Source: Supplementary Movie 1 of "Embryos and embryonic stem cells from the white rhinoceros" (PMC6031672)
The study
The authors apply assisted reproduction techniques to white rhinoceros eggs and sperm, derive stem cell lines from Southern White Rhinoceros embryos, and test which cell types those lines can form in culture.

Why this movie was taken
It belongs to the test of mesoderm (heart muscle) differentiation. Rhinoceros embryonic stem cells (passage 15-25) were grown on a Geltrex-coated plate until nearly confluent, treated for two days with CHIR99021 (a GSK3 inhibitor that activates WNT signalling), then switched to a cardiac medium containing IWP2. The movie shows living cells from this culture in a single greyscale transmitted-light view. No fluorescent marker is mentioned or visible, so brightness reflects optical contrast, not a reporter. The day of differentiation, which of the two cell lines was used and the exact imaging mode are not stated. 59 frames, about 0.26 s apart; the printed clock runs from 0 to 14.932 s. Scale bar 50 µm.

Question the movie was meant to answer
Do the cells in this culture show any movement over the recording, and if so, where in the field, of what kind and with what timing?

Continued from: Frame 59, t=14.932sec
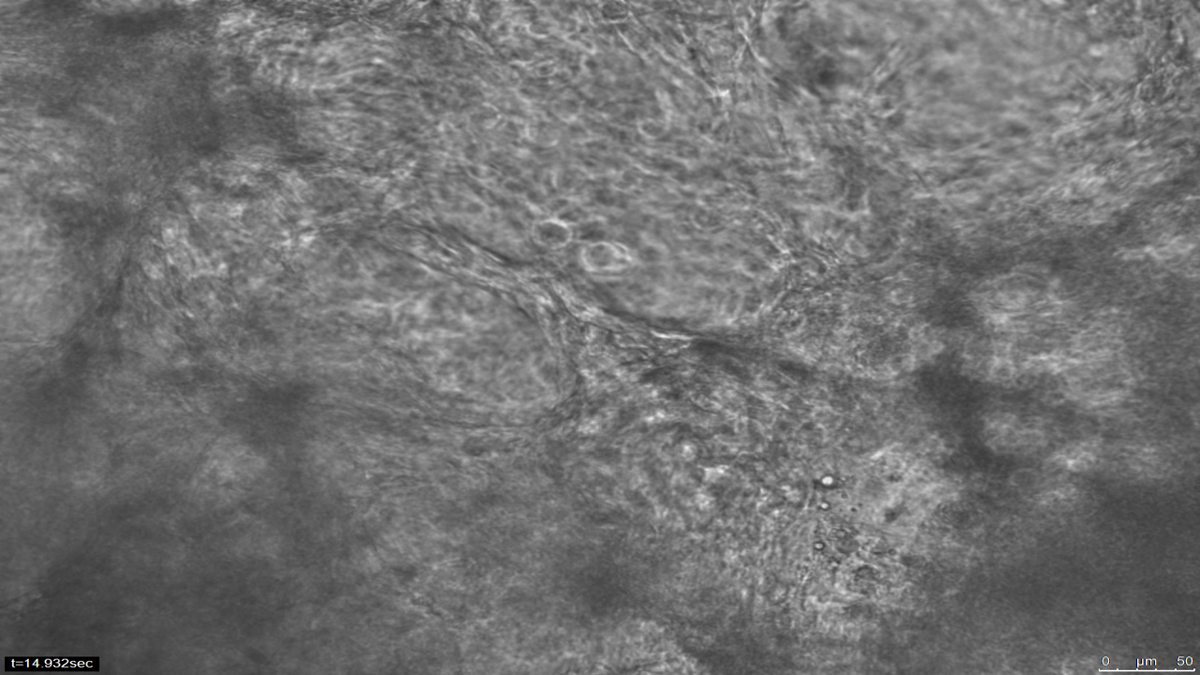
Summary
One patch of cells below the central strand junction contracts repeatedly without visible stimulation, inside a thick tissue that is otherwise almost still. In cardiomyocytes derived from stem cells of other species, spontaneous depolarisation raises calcium, sarcomeres shorten and calcium reuptake relaxes them; that is probably the mechanism here.

The patch shows a faint inward pull at the very start, probably the end of a beat, then contracts at about 1.29, 2.83, 4.12, 5.66, 7.21, 8.75, 10.4, 11.84, 13.13 and 14.93 s. The pulls at 2.83, 8.75 and 13.13 s look smaller, and the one near 10.4 s is seen only as slight movement at 10.30 and 10.56 s. The mean interval is 1.5 s, or 40 per minute. That lies within the range reported for human stem-cell cardiomyocytes made with CHIR and IWP2 (PMC6831300).

In each beat, cells on all sides draw toward a point about 45 µm below the junction. Flanks about 125 µm apart approach by up to 3.8 µm, or 3%. In the full beats about nine-tenths or more of this reverses by the next frame, and the tissue regains its earlier arrangement, as at 6.18 and 9.27 s. The deformation is therefore elastic, without visible remodelling. The last relaxation isn't recorded.

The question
Yes. The movie clearly shows local, rapid, reversible contraction of the granular cell mass below the central junction, with the adjoining strand involved. The rest frame at 9.27 s and the contracting frames at 7.21 and 14.93 s show it best: the mass draws inward, its texture changes into arcs and the strand swings sideways, while the smoother territories move no more than about 0.3 µm. Beats recur every 1.3 to 1.8 s, and all fit an even 1.5 s rhythm to within about half a frame, so sampling at 0.26 s can explain the spread. The authors describe the cells as beating cardiomyocytes. The movie alone only partly supports that identity, because no marker, striation or calcium signal is visible.

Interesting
First, the beating region has uneven edges. It spans roughly 300 µm including the strand and stops abruptly at the smoother rounded territories, but fades gradually toward the refractile bodies, the brightest of which is pulled about 1 µm in strong beats. The smooth territories may be non-contractile, poorly coupled, or excited without shortening. I am confident of the localisation but not its cause. Calcium imaging followed by troponin and connexin-43 staining of the same field would separate these.

Second, the strand beside the patch becomes brighter and more continuous at 7.21, 11.84 and 14.93 s and swings about 1.5 µm sideways, away from the ring-shaped outlines, instead of sliding lengthwise toward the patch. A curved cable being tightened could do this, as could shortening of its own cells. I am confident that it moves and unsure why; a change of focus may add to the brightness. Faster imaging at several depths, cutting the strand by laser and staining for collagen and sarcomeres would test this.

Third, the rhythm is steady yet the recorded strength varies more than tenfold. A beat mostly over within one frame interval will be caught at different phases, and the evenly timed weak frames fit that, although true beat-to-beat variation is possible. I am sure of the rhythm, unsure about strength. Imaging at 100 frames per second with calcium recording, then blocking pacemaker currents or calcium release, would test both.

